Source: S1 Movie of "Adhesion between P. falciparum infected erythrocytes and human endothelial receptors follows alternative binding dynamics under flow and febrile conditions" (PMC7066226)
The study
The authors pump red blood cells infected with P. falciparum (isolates IT4 or 3D7) over cultured cells carrying one human receptor, at controlled wall shear stress and temperature, and track individual infected cells by software.

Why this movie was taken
It is an example for knobless trophozoite-stage infected erythrocytes (lacking the usual surface protrusions) flowing over a layer of CHO-745 cells expressing CD36 fused to GFP. Shear stress is probably 3 dyn/cm² (2 if S2 Movie); the isolate is not certain. Single grey transmitted-light panel; no fluorescence shown. Numbered coloured circles are overlaid on the images, apparently track labels from the trackdem R package; the paper does not explain the colours. Images were taken every 5 s, 10 min per shear stress. No clock or scale bar is visible; playback may repeat images, and the label numbers do not simply rise from first to last frame. The analysed field is 0.2 mm².

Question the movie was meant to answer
At this shear stress, do infected erythrocytes attach to the CD36-expressing cells, and how do they behave if they do?

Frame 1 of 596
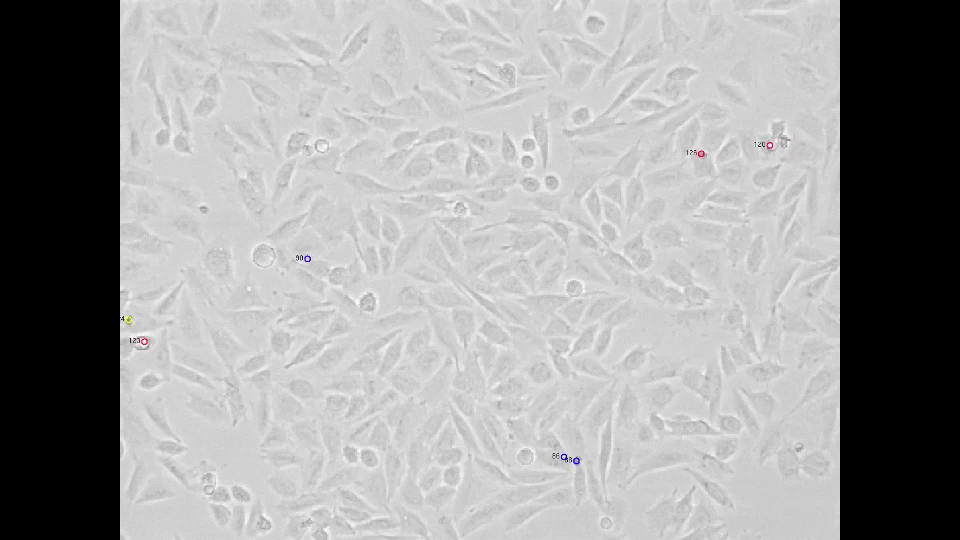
The adhesive surface here is a layer of CHO-745 cells, a hamster line known to lack normal glycosaminoglycans, so captured red cells should be held mainly by the human CD36 these cells were engineered to display. The other partner is the trophozoite-stage infected erythrocyte. By this stage the parasite has usually exported PfEMP1 to the host membrane, where, in other work, its CIDR domains bind CD36. Knobs, too small to resolve here, cluster PfEMP1, and much less of it reaches the surface of knobless cells (PMC10385726). Drag at a few dyn/cm² then tests whether a passing cell can be caught, and whether it stays put, rolls or flips along as bonds break behind and form ahead, or lets go.

For now the CHO layer is attached but incomplete: spindle-shaped and polygonal cells are spread flat with bare gaps between them, which offer no cellular CD36. Scattered rounded cells, probably dividing or loosely attached, stand up into the flow and may disturb it locally. Infected cells are sparse, with only seven tracks marked, mostly well separated. Some marks sit beside rounded cells or clumped material, so not every one is certainly an erythrocyte. A single frame cannot separate bound cells from passing ones; residence and displacement must show that.

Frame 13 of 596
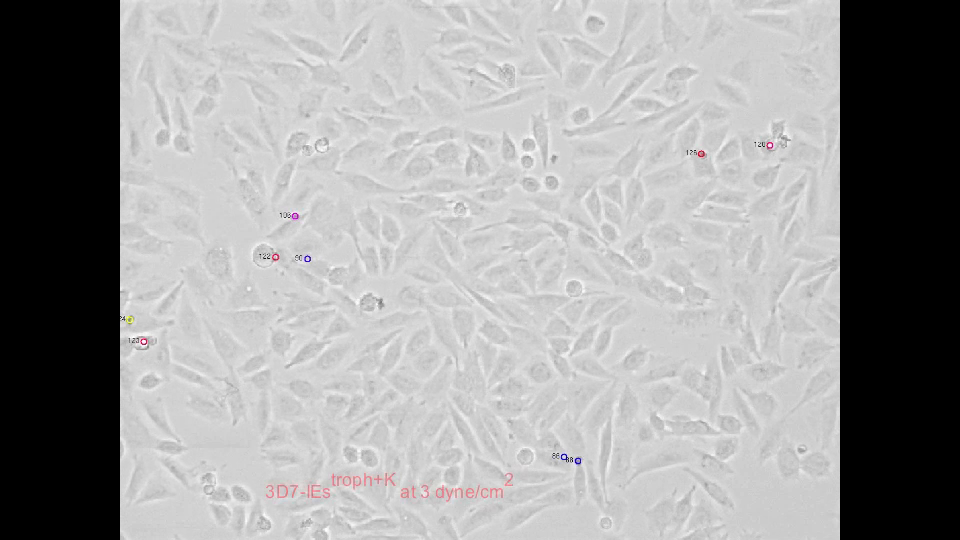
Infected erythrocytes are now being caught, and at least one keeps moving after capture. Cell 106 appears beside a spindle-shaped CHO cell and advances about 10 µm along the surface by the next new image. A small unmarked cell that has arrived beside a group of rounded CHO cells also moves, slipping past the tip of a neighbouring spindle cell, which puts the flow toward the right. Such slow movement fits rolling, with PfEMP1–CD36 bonds breaking at the trailing edge as new ones form ahead, although spin is not resolved; in other work on endothelium rich in CD36, trophozoite-stage cells flip end over end rather than roll smoothly (PMC6269544). Most of the original tracks hold position, so they are firmly bound or not erythrocytes.

Track 122 and an unmarked dark clump both appear on the downstream side of rounded cells, where slower flow probably helps retention. A dark cell upstream of 106 disappears just as 106 appears; it may be the same cell, released and recaptured.

The on-screen title reads 3D7 "troph+K" at 3 dyn/cm²; a companion movie is titled "troph-K", so these are very probably knobby cells.

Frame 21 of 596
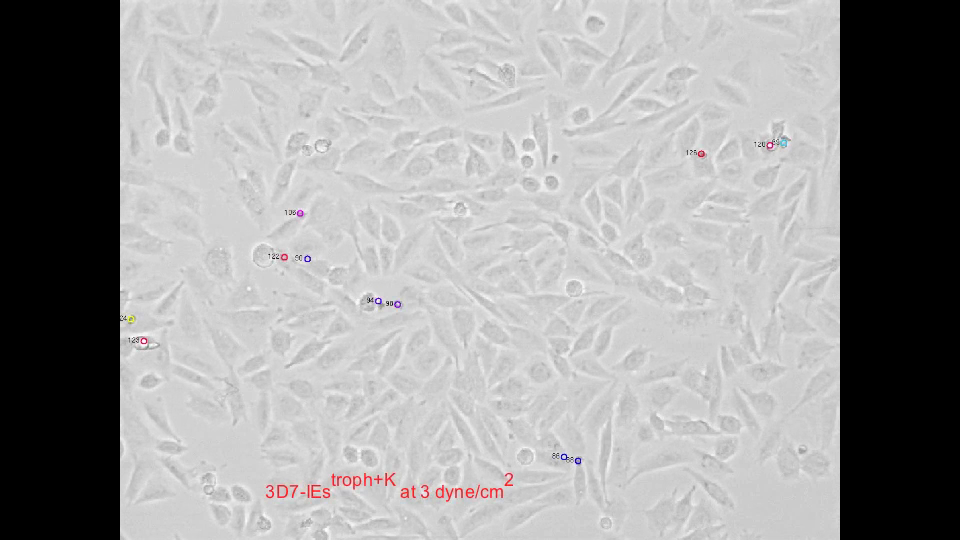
Several infected erythrocytes are rolling slowly while bound. Cell 122 has moved off the downstream edge of its rounded CHO cell by a bit less than one red-cell diameter, and 106 has advanced about half a diameter along a spindle cell. Two new 5 s images separate these views, so they move at roughly 0.3–0.6 µm/s. An unbound cell near the wall at 3 dyn/cm² should travel more than a thousand times faster, so PfEMP1–CD36 bonds are probably breaking and re-forming continually. Leaving the shelter of the rounded cell did not sweep 122 away.

The dark clump beside another rounded CHO cell now carries two separated marks, probably infected cells pulled apart by drag, though tracks may have swapped. The new mark beside 120 lies on material already there, so it is not a new capture. Cells 90, 86 and 88 stay put.

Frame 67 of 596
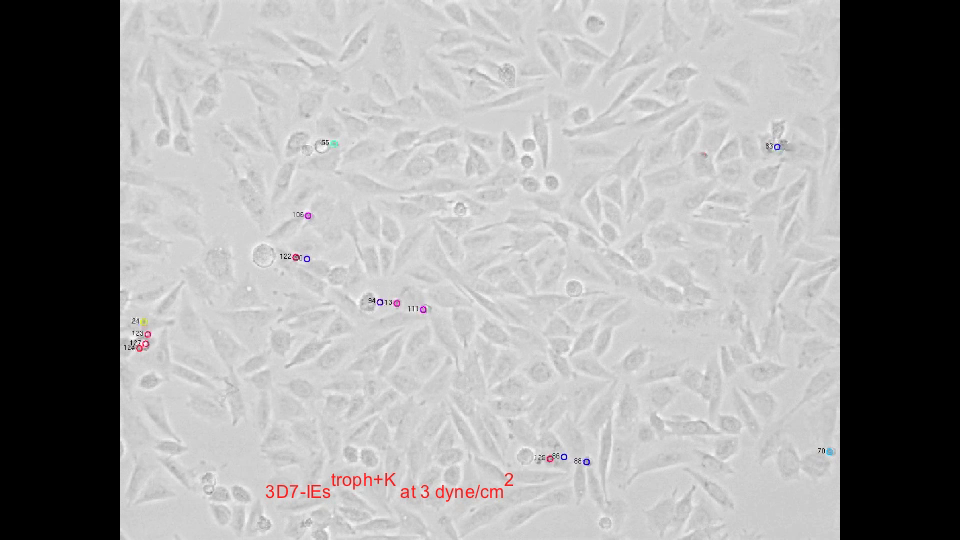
Infected erythrocytes keep rolling, but unevenly, so local CD36 contact rather than shear alone probably sets their pace. Cell 106 creeps to the tip of its spindle-shaped CHO cell and then stops. Cell 122 advances early, holds, and barely moves again before nearing the still stationary 90, while 88 shifts nearly one red-cell diameter. Near the downstream edge, a previously unmarked cell, now 70, travels about 20 µm while slowing. At 5 s per new image, these cells average at most about 0.3 µm/s. Pauses now last across several new images, so they are real, perhaps where PfEMP1–CD36 bonds outnumber those breaking.

Rounded CHO cells act as collection points. The dark clump at 94 releases a second cell (113), which follows the first, apparently relabelled 111, along the surface. A new cell settles just downstream of another rounded cell. Beside 55, a small body attached briefly and left before this mark appeared, suggesting short-lived tethering. The small unmarked cell that had slipped past the rounded group also lets go early on and leaves nothing behind, a clear detachment.

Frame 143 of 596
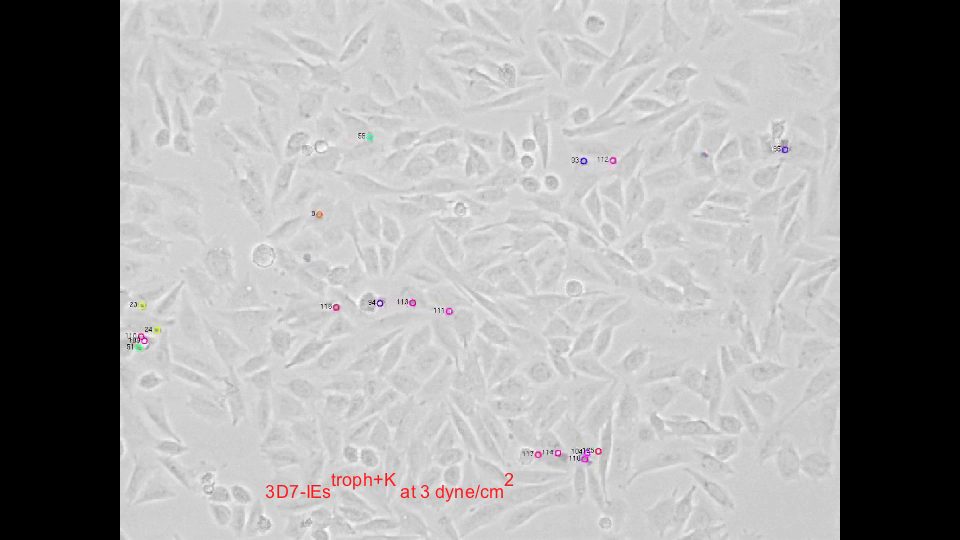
Infected erythrocytes are still accumulating, and they stop and restart independently, so their pace probably reflects each cell's own balance of PfEMP1–CD36 bonds breaking and forming. Cell 106, now labelled 8, leaves the tip of its spindle-shaped CHO cell, advances about one red-cell diameter and stalls. Cells 111 and 118 also step forward and then hold, while 55 does the reverse: after a pause it speeds up, covering about 25 µm overall. Because 55 and the newcomer 23 keep moving while the others stand still, a drop in flow cannot explain the pauses.

New cells 112 and 93 are caught one after the other on neighbouring surface and slow almost to a stop, without an obvious rounded cell sheltering them. Below, several cells form a line between a rounded CHO cell and a thin spindle cell, possibly held by sheltering, the obstacle or contact with each other. Cell 122 creeps up to 90; a dark body remains there unmarked, so losing a label does not prove release. Cell 70 disappears near the downstream edge, by detaching or rolling out.

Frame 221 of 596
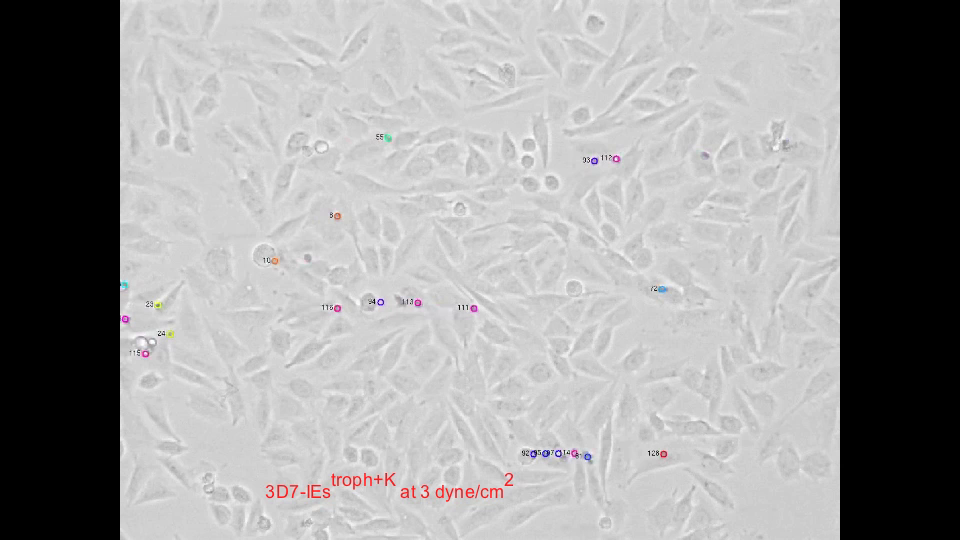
Infected erythrocytes still move mostly by slow, independent rolling, with a queue building where one path is obstructed. Cell 55 waits, then jumps forward in the second half; 111 lurches twice and gains about 18 µm, while 113, just behind on nearby surface, almost stops. Cell 8 restarts, then slows again. Shared flow with such different timing again points to local PfEMP1–CD36 bond turnover.

Beside the thin spindle cell, the line's front barely advances while cells behind it pack closer. This favours an obstacle or cell-to-cell crowding, though a strongly adhesive patch would look similar. The leading cell disappears and 128 soon appears beyond the spindle cell, then decelerates: probably the same cell, released and recaptured, or else a new arrival.

Capture continues. Cell 10 sits at the downstream edge of a large rounded CHO cell, and 72 on a spindle cell. Mark 95 vanishes, but dark material remains, so release is not shown.

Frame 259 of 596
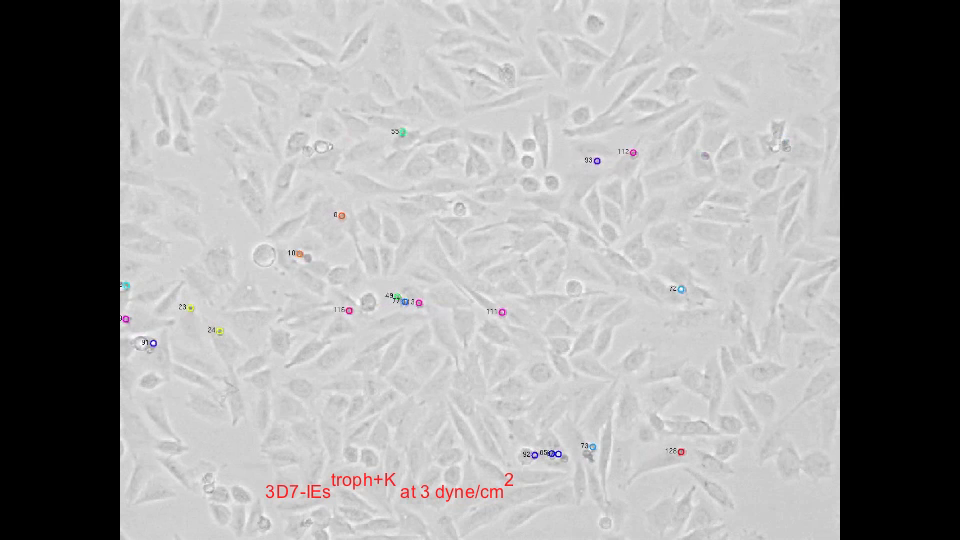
Infected erythrocytes remain bound while rolling at very different speeds. Cell 24 moves steadily for about 35 µm (roughly 0.55 µm/s at 5 s per new image), and 23 and 111 cover 20 µm or more. Meanwhile 8, 93 and 113 hardly move. Cell 72 advances and then stalls, whereas 112 holds and then jumps at the end. These differences under shared flow still fit local PfEMP1–CD36 bond turnover.

Cell 10 leaves the rounded CHO cell and rolls about 18 µm, slowing as it nears a stationary, unmarked dark cell. Sheltering therefore helped hold it only temporarily, and contact with the second cell may now be slowing it.

The line beside the spindle cell splits: its front cells bunch against the spindle cell while the rear group stays put behind a gap. An obstacle can explain the front, but the rear cells probably have their own bonds. Marks 49 and 77 lie around dark material already present beside 113, so they do not establish new captures, although 94 may have moved there.

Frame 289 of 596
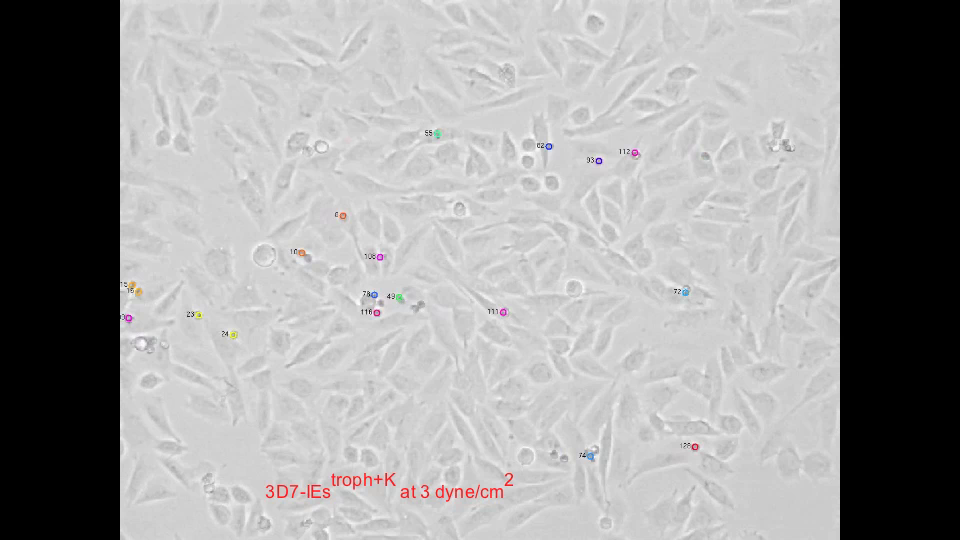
Infected erythrocytes keep changing pace individually, which suggests that no cell has a fixed speed and that the local PfEMP1–CD36 bond number keeps shifting. Cell 55 rolls about 25 µm, more than half of it in the last third, while the recently fast cell 24 slows to about 9 µm and 111 nearly stops. Cells 8, 93 and 112 barely move.

Cell 116 lurches forward and then creeps past the side of a rounded CHO cell, so this obstacle slows it without trapping it. A dark body appears in that CHO cell's lee as 116 is still approaching and stays, probably a new capture or the earlier occupant returning into view. Cell 108 also arrives and creeps, while 10 stalls against its dark neighbour, strengthening the idea that contact between erythrocytes slows rolling.

Marks on the rear group by the spindle cell vanish, but at least two bodies stay; the rearmost cell, 92, either left or closed up. The clump at 113 likewise persists unmarked, and 74 relabels cells already held, so label counts misstate adhesion.

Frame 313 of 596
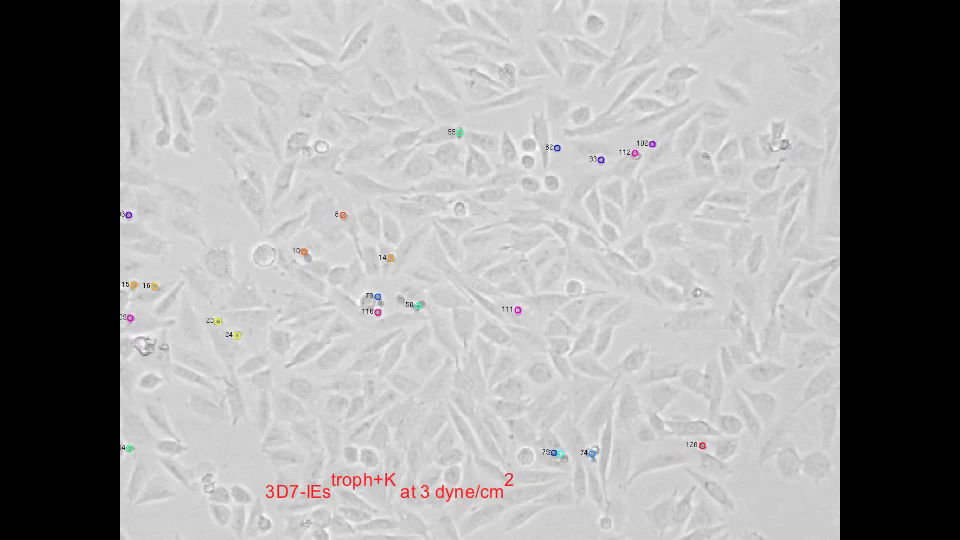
Infected erythrocytes are still swapping between rolling and stalling, as expected if each cell's PfEMP1–CD36 bond number keeps changing. Cell 111, nearly stopped before, lurches midway and gains about 11 µm. Cell 24 slows to roughly 3 µm while 23 rolls about 14 µm and closes on it, and 55 continues for about 16 µm. Cells 8, 112 and 116 hold, and 10 stays against its dark neighbour. By contrast, 16 creeps and then pulls away from adjacent 15, so closeness between erythrocytes does not always hold them.

Two cells appear at the upstream edge and creep inward; they probably bound outside the field and rolled in, so arrivals there overstate local capture. Cell 102 appears just beyond 112, either a new capture or a cell re-caught after release.

Losing a mark again does not mean detachment: a body remains at 72's site and later sits slightly downstream. Cell 108 becomes 14 while creeping on, and the new marks behind 74 cover the rear group already there.

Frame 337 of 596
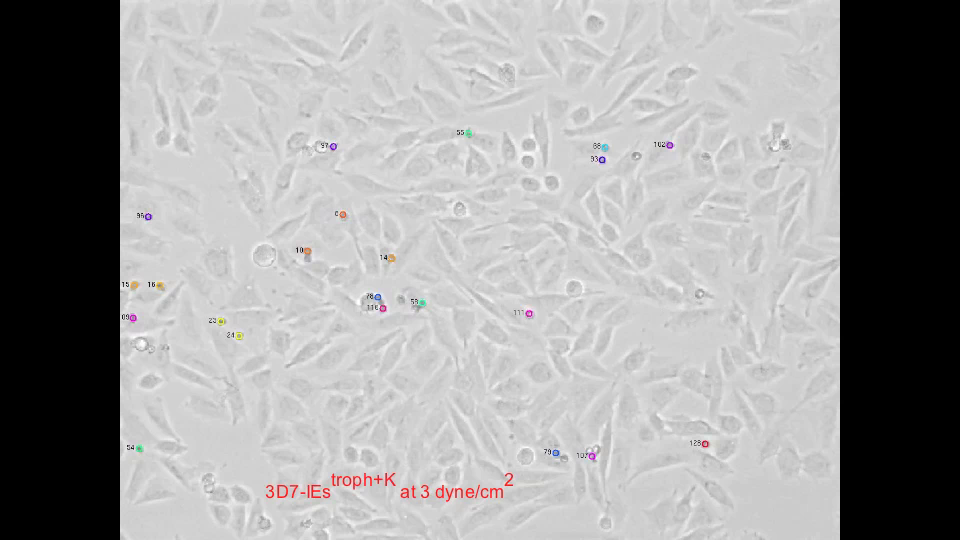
Infected erythrocytes remain captured but keep changing pace, and the local surface now looks like a likely brake. Cell 23, recently fast, covers only about 2 µm and stalls well short of the equally slow 24. Since they do not touch, crowding cannot explain it; both may sit on surface richer in accessible CD36, though cell-to-cell differences in PfEMP1 could also contribute. By contrast, 96, which rolled in at the upstream edge, advances steadily for about 14 µm, while 102 covers most of its 12 µm early and then nearly stops.

Cell 82 creeps, then vanishes, and a mark, 68, appears some 25 µm downstream beside the almost fixed 93. This is probably release and rapid recapture, although a new arrival is possible.

Mark 97 appears at the downstream rim of a rounded CHO cell. It hugs that rim and no separate dark body is clear beneath it, so a sheltered capture is not shown. Cell 112 loses its mark but its body remains. Cells by the spindle cell likewise persist under changing labels, so no detachment is shown there.

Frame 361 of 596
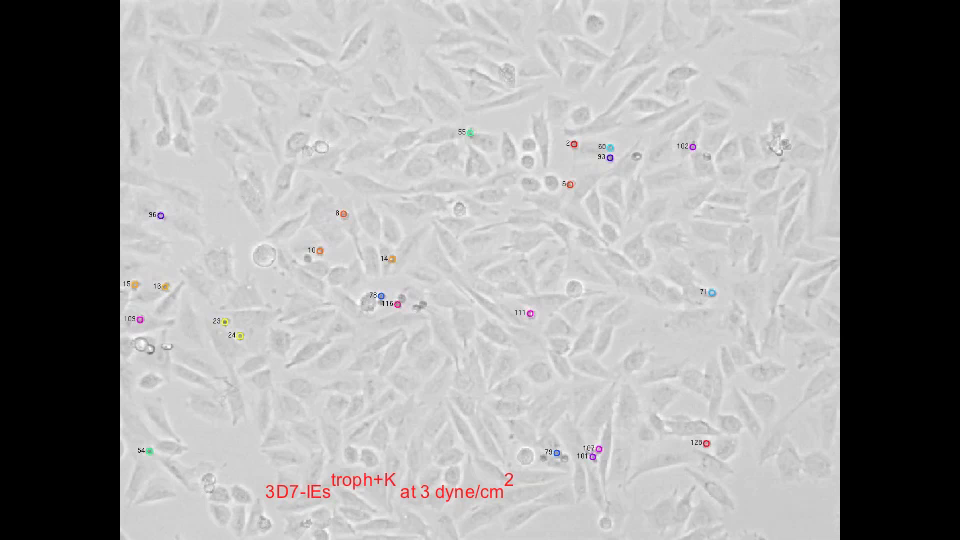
Infected erythrocytes still roll in bursts, and contact with a neighbour does not reliably hold them. Cell 10 leaves its stationary dark neighbour and rolls about 9 µm, as if the contact was a temporary brake. Cell 116 abruptly pulls away from the rounded CHO cell, gains about 11 µm, then stalls near the next dark erythrocyte. Cell 102 makes two lurches separated by a pause, while 8, 55 and 111 barely move. Early on, about half of the marked cells step forward in the same image, so a brief rise in flow probably helps trigger some bursts; which cells yield still seems to depend on each cell's own PfEMP1–CD36 bonds.

Capture continues: 2 appears near rounded CHO cells, lurches and stops, and another cell appears beside a rounded CHO cell and creeps off slowly. Another dark cell joins the rear group behind the thin spindle cell. Cell 71 is probably an unmarked body already held just upstream, and 58's body outlasts its mark. Mark 97 jumps upstream around the rounded CHO cell's rim, returns and then sits just off it; it therefore probably follows the rim rather than an erythrocyte.

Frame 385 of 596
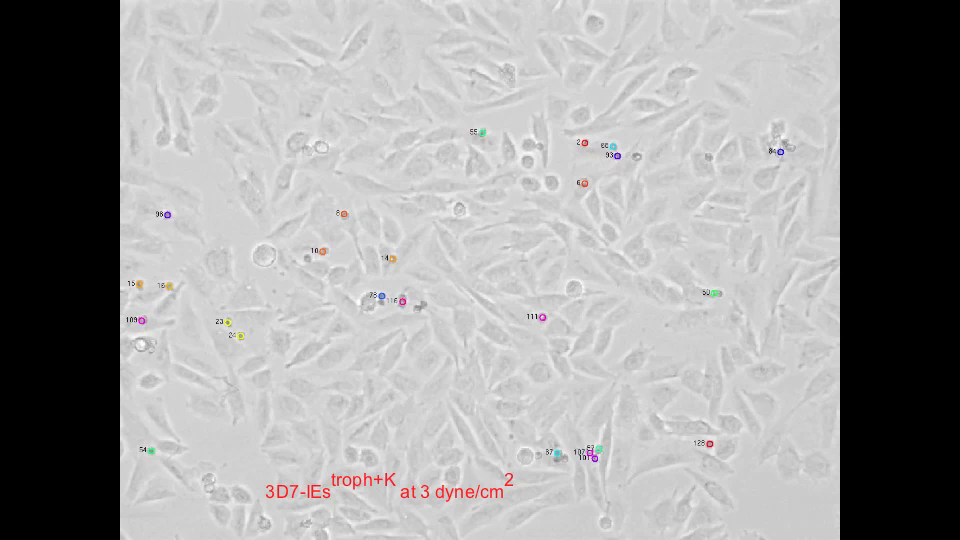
Infected erythrocytes remain captured and keep rolling at independent paces, with one probable release. Cell 55 gains about 9 µm, most of it in a final jump, 111 lurches midway and then creeps, and the cell now labelled 6 does most of its 10 µm early. Cell 93, almost fixed until now, gradually speeds up and pulls ahead of adjacent 68, as if its PfEMP1–CD36 bonds were thinning; 8, 14 and 24 barely move.

Cell 102 creeps, then vanishes without leaving an obvious body, so it has probably detached. Mark 84 appears about 60 µm downstream beside clumped material at the same moment, but that material was already there, so recapture is not shown.

Near the upstream edge, small bright bodies come and go beside a rounded clump, each in place for only an image or so. They are about erythrocyte-sized and much smaller than the rounded CHO cells, so they are probably loosely tethered or passing material, not CHO cells stripped by drag. Labels 50 and 67 mark bodies already held.

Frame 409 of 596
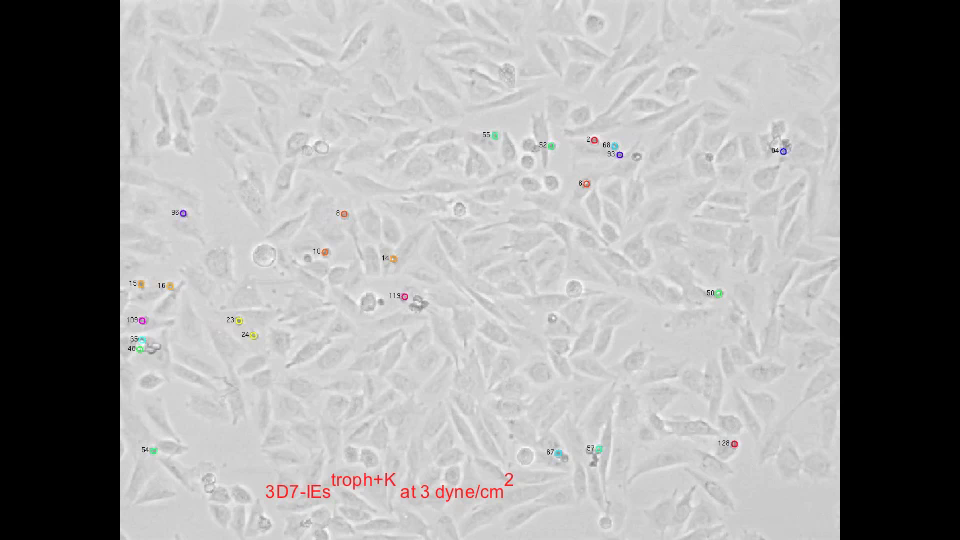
Infected erythrocytes continue to roll in independent bursts, and contact with other erythrocytes is gathering some of them into a cluster. Cell 116 advances into the dark cells downstream of a rounded CHO cell and stays there while 78 follows it off that CHO cell. Mark 119 then jumps upstream, from the cluster to the trailing body, so that is probably a label swap, not backward rolling. Crowding or slower flow around the cluster could brake the arrivals.

Elsewhere 128 creeps, then lurches at the end, covering about 18 µm in all. Cell 96 does likewise over about 11 µm. Neighbours 23 and 24 gain similar distances differently, 23 steadily and 24 mostly in one jump, again favouring separate PfEMP1–CD36 bond turnover. Cell 93 has nearly stopped again, so its earlier acceleration did not lead to release.

Cell 52 appears beside rounded CHO cells and hardly moves, probably a new capture. Cell 111 and the line by the spindle cell lose marks, but bodies remain. New marks at the upstream rounded clump may not be erythrocytes.

